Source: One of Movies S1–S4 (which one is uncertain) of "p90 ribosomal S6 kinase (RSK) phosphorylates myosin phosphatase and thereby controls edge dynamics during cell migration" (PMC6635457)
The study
The authors ask whether ERK signalling, through its substrate kinase RSK, acts on MYPT1, the targeting subunit of the phosphatase that switches off myosin II, and whether this matters for cell movement. They use inhibitors, MYPT1 mutants, migration tracking and imaging of the cell edge.

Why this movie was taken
The four movies compare steady-state edge dynamics in Cos7 cells co-transfected with FLAG-PP1C (the phosphatase catalytic subunit), Emerald-LifeAct and one of: empty vector (1), HA-MYPT1 wild type (2), HA-MYPT1 S507A, which cannot be phosphorylated at Ser-507 (3), or HA-MYPT1 S507D, which mimics phosphorylation there (4). Single greyscale panel; the signal is Emerald-LifeAct, which labels actin. Spinning disk confocal, 60× oil objective. The methods give one image every 5–10 s for 10 min; the exact interval for this 71-frame file is not stated. No clock or scale bar is visible in the frames supplied.

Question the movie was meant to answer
How does the cell edge move over time, and how is actin arranged behind it, in a cell with the given MYPT1 construct?

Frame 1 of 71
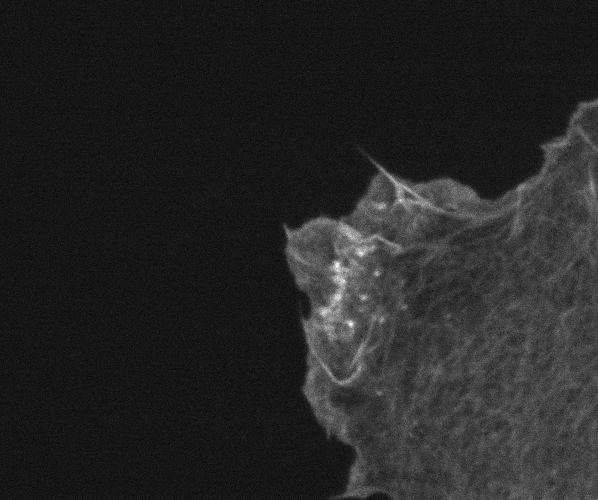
This Cos7 cell moves its edge through a balance of two actin systems. Branched filaments polymerising against the membrane push out thin lamellipodia, while myosin II pulls on bundles behind them, restraining protrusion and driving retraction. Myosin II is active when its regulatory light chain is phosphorylated; PP1C, brought to myosin by MYPT1, removes that phosphate and relaxes the network. The experiment asks whether RSK phosphorylation of MYPT1 at Ser-507 tunes this brake and so changes edge behaviour. Emerald-LifeAct reports filamentous actin, not myosin activity, so contractility must be inferred, and the MYPT1 construct in this cell is unknown.

At the start the cell has a mixed edge. Several rounded, thin lobes bulge from the corner, probably lamellipodia, separated by concave stretches where actin bundles run along the margin, as expected of edges under tension. One straight bundle extends beyond the membrane lobes and roots in the cortex; it could be a filopodium or a retraction fibre. Behind the corner, actin gathers in bright puncta and in a sharply curved bundle, perhaps ruffles, folded membrane or endocytic actin. The cell body holds a fine meshwork with few thick stress fibres, compatible with modest contractility, though one frame cannot show which lobes are advancing.

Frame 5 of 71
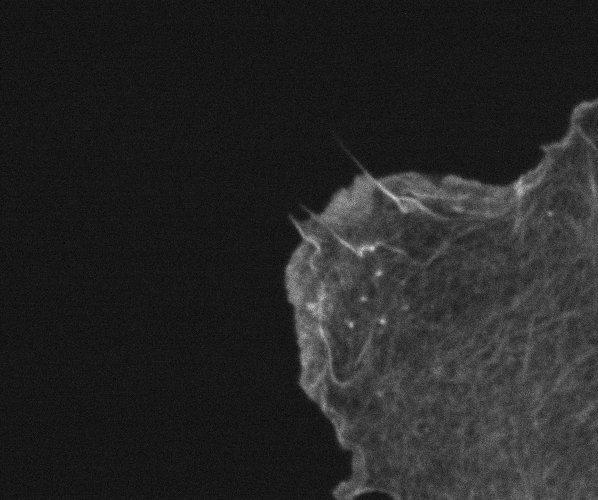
The cell turns its patchy edge into an almost continuous protruding front, in roughly 20–40 s if the stated imaging rate applies, although one part gives way first. The rounded side lobe at the corner draws back and its margin creases, while the notch below it fills, probably as branched actin assembly starts along stretches that were concave. A thin lamellipodial band then widens along that side, and a second sheet advances into the gap between the two original lobes. The upper lobe spreads sideways and swells, then flattens slightly as bundles appear parallel to its margin, which suggests folding into a ruffle or actin arcs compacting under myosin pull.

The straight bundle reaches farther out, which favours a filopodium over a retraction fibre. Two more spikes stand at the corner, but retreat of the side lobe may have exposed them rather than growth. The clustered actin behind the corner shifts toward the margin and fades, as a travelling ruffle or actin wave might, while several discrete puncta stay put, perhaps anchored at the substrate or at endocytic sites. The cell-body meshwork still forms no thick stress fibres.

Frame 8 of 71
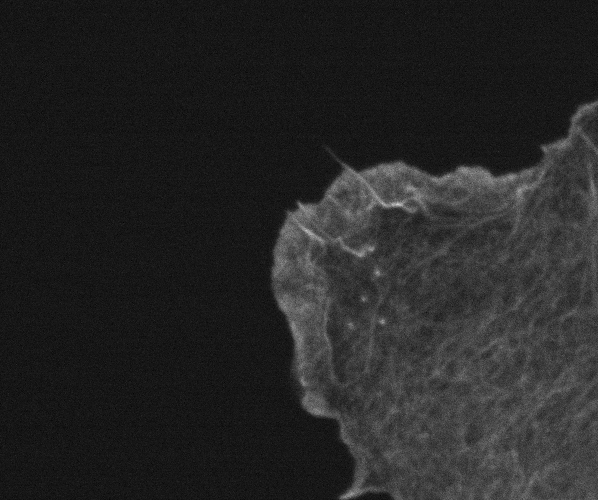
The cell has joined its separate lobes into one broad lamellipodium around the corner, and branched actin assembly is probably outpacing the inward flow of the network. In about 15–30 s, if the stated rate applies, the side lobe advances quickly and then nearly stalls, while the top margin starts a second bulge. Just below the side lobe, a small lobe pushes out and then slips back as the waist above it fills, so protrusion is shifting along the edge rather than switching on everywhere at once.

The advancing sheet overtakes the spikes, whose exposed tips shorten while their roots kink and bend. Retrograde flow pressing filopodial bundles against slower lamellar actin could do this. The curved bundle behind the side lobe hardly moves but fades, and may mark the lamellipodium–lamella boundary. Folds in the top sheet fade too, which favours a settling ruffle over arcs compacting under myosin pull. The inner puncta stay put, so they are probably anchored.

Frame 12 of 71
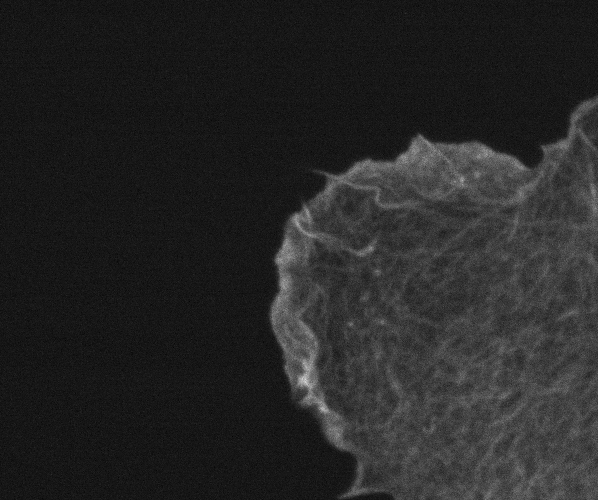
The cell is passing protrusion along its edge in both directions away from the corner, so the continuous front noted earlier did not last. Along the top, branched actin assembly probably moves away from the corner: the second bulge grows steadily into a broad sheet while the original lobe only holds its position. On the side, a cleft opens early in the upper lobe, whose sheet then narrows as the farthest-reaching stretch shifts down the margin and the waist and lower hollow fill. Such lateral travel fits a self-propagating actin wave, with local retraction behind it.

Actin brightens and folds near the base of the side lobe, probably ruffling where the sheet buckles or adheres poorly. The long spike swings toward the margin as its root kinks into a step. A new straight bundle forms at a pointed peak of the top sheet, probably a microspike. The inner puncta keep their positions but dim, through disassembly or a focus change. Still no thick stress fibres assemble, although LifeAct cannot show myosin activity directly.

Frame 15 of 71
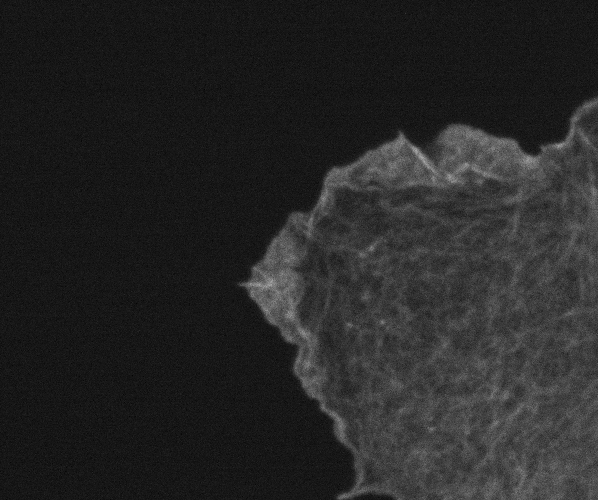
The cell restarts protrusion on the side nearer the corner, so the steady spread away from it described earlier did not hold there, although the top sheet keeps gaining ground; actin assembly looks more excitable than one-way. LifeAct brightens in the upper side sheet first, then the edge surges into a triangle with a spike at its apex, and then nearly stalls as the sheet dims. A burst of branched assembly, overtaken by disassembly or retrograde flow, would fit. Below it, the ruffled margin draws back to a narrow rim.

At the corner, the cleft deepens and its edge becomes a straight actin bundle, probably under tension, while the long spike loses its exposed tip and folds into the margin. Along the top, the microspike sweeps sideways and thickens; a notch then opens beside it, splitting the sheet, as its root puncta resolve into a zigzag fold. Sharper bundles line the sheet's base, perhaps actin compacted by local myosin pull. The inner puncta hold their places: one keeps fading while others stay level or brighten slightly, which favours local turnover over a shared focus change.

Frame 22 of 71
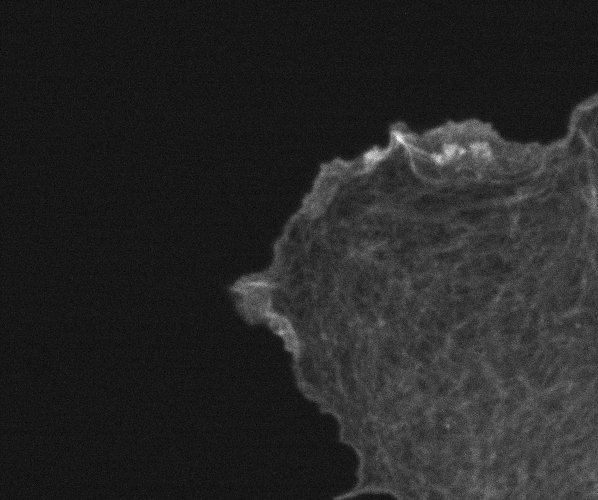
The cell is running its lamellipodia through surge and collapse while the sparser lamella takes over the ground behind them, in about 35–70 s if the stated rate applies. Between corner and microspike, the top sheet first swells; its margin then blurs, probably lifting out of focus, and abruptly peels back into bright clumps, as a poorly attached ruffle would. The side sheet narrows next to the corner while its far half spreads; then its lower margin folds back. Yet most of the outline ends near or beyond where it began, and fine meshwork now fills former dense sheet, including the cleft at the corner.

The top microspike is not anchored: its tip swings outward and toward the corner with the swelling sheet, then rides back almost to its starting place as the sheet peels. The side spike instead creeps outward before the sheet folds below it, by slow tip growth or with the sheet's advance. The top microspike bends at its root and joins a curved bundle along the sheet's base, strengthening the idea of arcs forming under myosin pull; in melanoma cells, sideways-moving filopodia that bind myosin II become arcs (PMC2910478). Beyond it, clumped actin builds and persists behind a fresh thin fringe: folded membrane or local assembly.

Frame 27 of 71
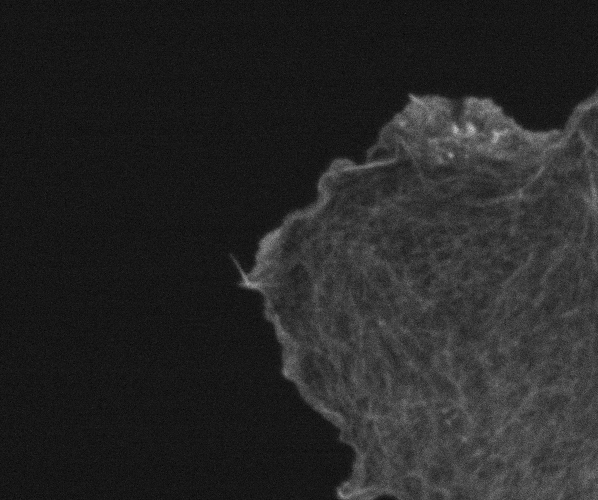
The cell is moving protrusion from collapsing sheets to neighbouring stretches of edge, now over roughly 25–50 s if the stated rate applies. The top fringe grows steadily into a broad lamellipodium that overtakes the microspike, probably through sustained branched assembly. The clumps behind it break into puncta; most of these come to lie farther out, by about as much as the edge advances, while the deepest spots stay in place. Unfolding membrane could carry actin outward like this, or old foci could dissolve as new ones form nearer the front; the deepest spots could mark adhesions or endocytic sites. Finally a narrow cleft splits the front.

Toward the corner, the ruffled margin flattens into a straight edge bundle, probably under tension. The microspike's link to the curved basal bundle disappears, weakening my earlier case for a myosin-pulled arc.

On the side, the triangular sheet collapses to a spike, then a fresh lamellipodium starts on the spike's corner-facing flank. The spike's base slips back while a thin tip emerges at a sharp angle, so its end is probably not firmly anchored.

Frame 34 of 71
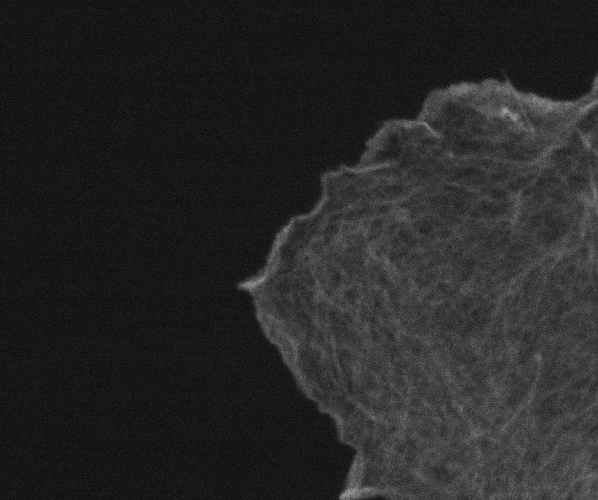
The cell keeps its top front advancing away from the corner while the end nearer the corner gives way, over roughly 35–70 s if the stated rate applies. The cleft closes first, narrowing to a hole that soon fills, probably by fresh branched assembly. As the corner-side sheet falls back, a spike there stands out farther, then quickly swings down and bends into the margin. Exposure by retreat probably adds to any real elongation. A second spike appears at the far shoulder and is then largely overtaken. By the end, dense actin is confined more to the rim, with sparser lamella behind.

Most corner-side puncta vanish, and the remaining cluster keeps drifting outward and away from the corner, against expected retrograde flow; only the deepest spot holds. This continued drift favours shifting folds or turnover over fixed adhesions.

On the side, the thin tip swings in and vanishes, and the fresh flank sheet collapses. The apex nevertheless holds between straightening margins, reviving the possibility of an adhesion at the spike's base.

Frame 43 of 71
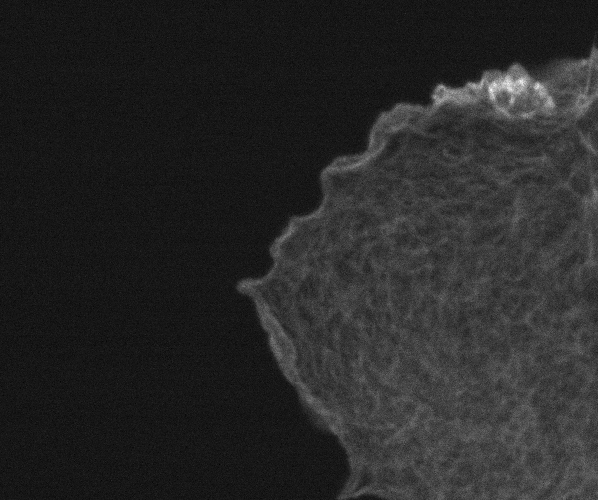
The cell drives its top front through another surge and collapse, over roughly 45–90 s if the stated rate applies. Branched assembly probably powers the fast phase: the sheet shoots out to a peak, with a microspike running from the inner puncta to its apex, while the concave edge beyond fills. The corner-side flank then folds into a bright clump. The microspike loses reach, buckles and disappears as the sheet blurs and peels back.

LifeAct builds up around the microspike's root before this collapse is complete, so local assembly may add to the folding of retracted membrane. The cluster finally opens into a ring of bright walls around dark hollows, which strengthens the folded-ruffle reading. Such folds can close into macropinosomes, but I see no internalised vesicle.

Toward the corner, thin fringes fill parts of the earlier hollows, so the corner-side retreat I described was temporary. The side apex still holds while the neighbouring margin reshapes, supporting an adhesion there. Fine bundles parallel to the top edge persist without thickening.

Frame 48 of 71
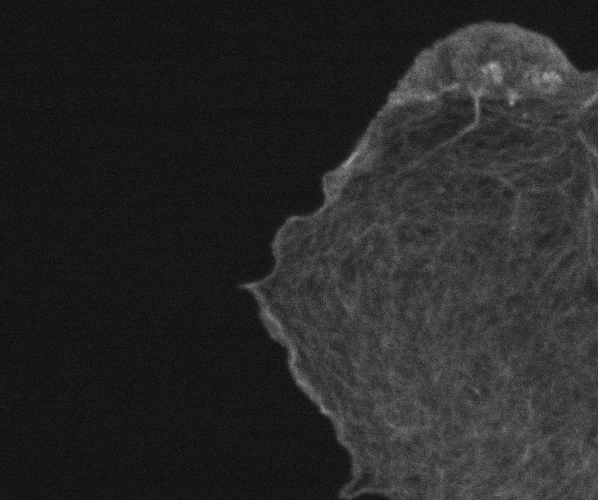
The cell relaunches a lamellipodium from the very ruffle left by the last collapse, in about 25–50 s if the stated rate applies. The sheet bulges out first, then advances at a fairly steady pace and widens both ways, as sustained branched assembly would drive it. The folded ring breaks into puncta and its hollows vanish without a visible vesicle moving inward, favouring unfolding or turnover over macropinocytosis. The deepest spot holds while the outer ones shift slightly outward.

A curved actin bundle appears behind the ruffle within one frame, so it probably folded down or came into focus rather than assembled from scratch. It may be the buckled microspike drawn into the lamella, as filopodia are elsewhere. Its outer end then slips inward and its bend sharpens, consistent with compression by retrograde flow.

Toward the corner, the lobes merge into a straighter margin with a bright edge bundle, perhaps under tension. The side apex holds, while the margin below retreats slightly.

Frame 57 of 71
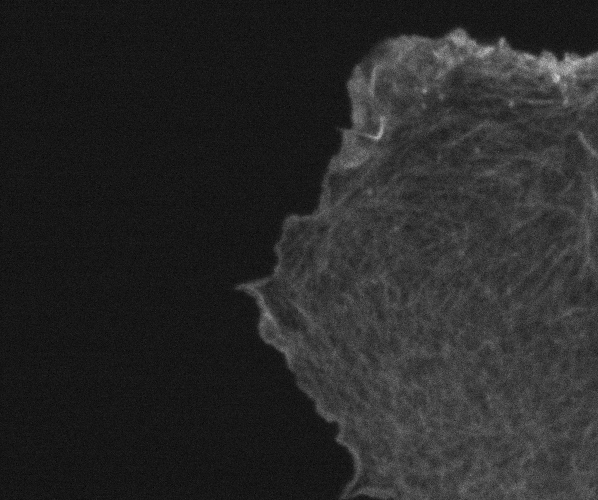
The cell swings protrusion back toward the corner as its top lamellipodium collapses, over roughly 45-90 s if the stated rate applies. A notch opens first, then the margin blurs and folds quickly into bright clumps, again like a poorly attached ruffle. Meanwhile a sheet spreads over the straight bundled edge beside it, probably driven by branched assembly, so any tension there did not prevent protrusion. The clumped ruffle later dims and thins, leaving sparser lamella with fine bundles parallel to the edge.

A straight spike projects from the new sheet while thin lamellipodium fills the angle below it. Its exposed tip then shortens and its root bends into a sharp hook, consistent with buckling as surrounding actin moves. The older curved bundle loses its outer arm, but its bend barely shifts before fading. That favours disassembly or focus change and weakens my earlier idea of compression by retrograde flow.

On the side, a small lobe swells just below the apex and partly subsides, while the apex holds.

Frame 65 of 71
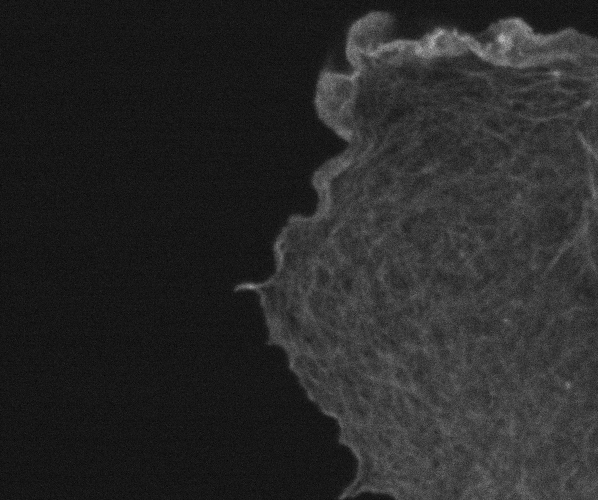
The cell surges at the corner, then breaks that front into two rounded lobes, over roughly 40–80 s if the stated rate applies. Branched assembly probably drives the surge: the sheet first covers the hooked spike, then swells past its old limit. The margin abruptly blurs and a deep notch opens, probably as poorly attached membrane lifts and folds. A second cleft opens along the spike's line and ends near its hook, which fades there; protrusion may be weaker or restrained at that site.

Along the top, new lobes rise and fold back into a bright ridge, then push out again as a narrow dense band. The parallel bundles behind it become clearer, reviving the idea of arcs compacted from lamellipodial actin, though their wavy course argues against strong tension.

On the side, the lobe below the apex flattens away and the apex thins to a bare, curved spike. Its tip holds while its base recedes, so I now favour a retraction fibre over an adhesion at the base.

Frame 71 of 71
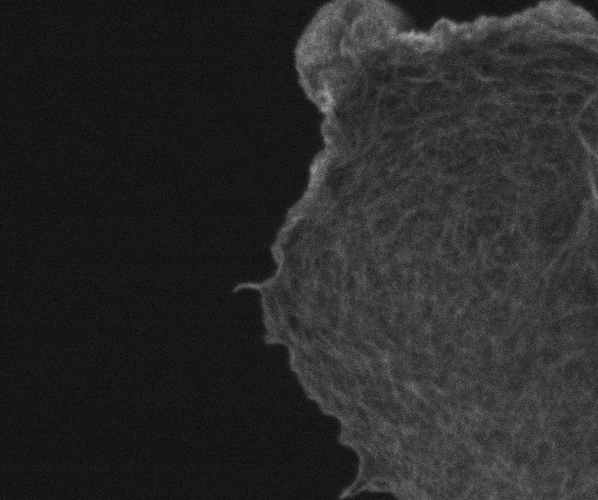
The cell fuses its two corner lobes into one large lamellipodium, over roughly 30–60 s if the stated rate applies. A faint sheet spans the cleft within one frame while the old margin stays visible as a bright line inside it. Lifted membrane settling back probably contributes alongside fresh assembly, so I overstated the cleft as a site of weak protrusion. The lower lobe then quickly folds along a bright diagonal ridge and shrinks to a knot at the sheet's base, while the rest swells steadily outward until it leaves the field, as sustained branched assembly would drive it.

Below the knot, the hollows fill and the stepped margin smooths behind a bright rim. The wavy bundles along the top loosen into a less ordered mesh on the corner side but stay parallel to the margin farther along, so compacting arcs remain possible there. The side spike holds at tip and base.

Across the movie, protrusion and collapse shift around the edge without thick stress fibres forming. That is compatible with modest contractility but cannot identify the MYPT1 construct.

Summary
This Cos7 cell advances by repeated cycles in which branched actin assembly probably pushes out a lamellipodium, the sheet lifts and folds into a ruffle, and sparser lamella fills the ground behind. At 5–10 s per image, the movie spans about 6–12 min; a full 10 min recording would mean about 8.6 s per image. In the first 1–2 min (frames 1–12) the cell joins its separate lobes into one front, and protrusion then spreads both ways from the corner. Around frames 15–22 (about 1–3.5 min) the side and top sheets surge and collapse. By frame 27 the side has narrowed to a spike, and afterwards that margin gains little ground. The top relaunches repeatedly, with further collapses peaking near frames 42, 50–52 and, at the corner end, 64 (about 3.5–7, 4–8.5 and 5–10.5 min). Each setback is partial: outward steps of the edge add up to about twice the inward ones, and the visible cell area grows by about 55%. The top edge ends far beyond its start, while the corner swells out of the field in a last surge. Fine meshwork and wavy bundles persist, but thick stress fibres never form in the part shown, which is compatible with modest contractility. LifeAct does not report myosin activity.

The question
The movie answers the question partly. Edge movement is clear: the cell edge is highly dynamic, with local surges and folding collapses, strong net advance along the top (frames 1, 27, 48, 71) and little net change on the side after frame 27. Actin arrangement is also fairly clear: a dense lamellipodial band or ruffle at active edges, then fine meshwork and thin bundles partly parallel to the margin (frames 12, 48, 71), without thick stress fibres.

The movie cannot show what MYPT1 or Ser-507 does. The construct is unidentified, and neither myosin phosphorylation nor phosphatase activity is visible. Three companion movies help only as a range: in one, the edge barely moves, by roughly a third as much per frame as here, and thick straight bundles cross the cell; in the other two the edge protrudes and ruffles actively. Their constructs are not labelled either, and each shows a single field. Without a scale bar or exact interval, absolute edge speed cannot be stated.

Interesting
1. The top edge ratchets: sheets collapse, yet lamella retains much of the new ground (frames 22–48). New adhesions may secure it. I am confident of the gain, but the mechanism is a guess. Imaging paxillin with LifeAct, plus kymographs, would test whether adhesions mark where collapse stops.

2. The cell relaunches a lamellipodium from its own collapsed ruffle (frames 43–48). Leftover actin or membrane signalling might prime the site, or folded membrane may simply flatten again. I am moderately sure of the sequence and unsure of its cause. Arp2/3 and Rac reporters with a membrane marker, and acute Arp2/3 inhibition, could separate these.

3. The side spike keeps its tip nearly fixed while its base recedes and the shaft becomes a thin curve (frames 48–71). It probably became a retraction fibre attached at its tip, but slow filopodial growth could also contribute. I am moderately sure. Reflection-interference or adhesion imaging would test attachment, and laser cutting would show whether the fibre carries tension; its curve suggests little.

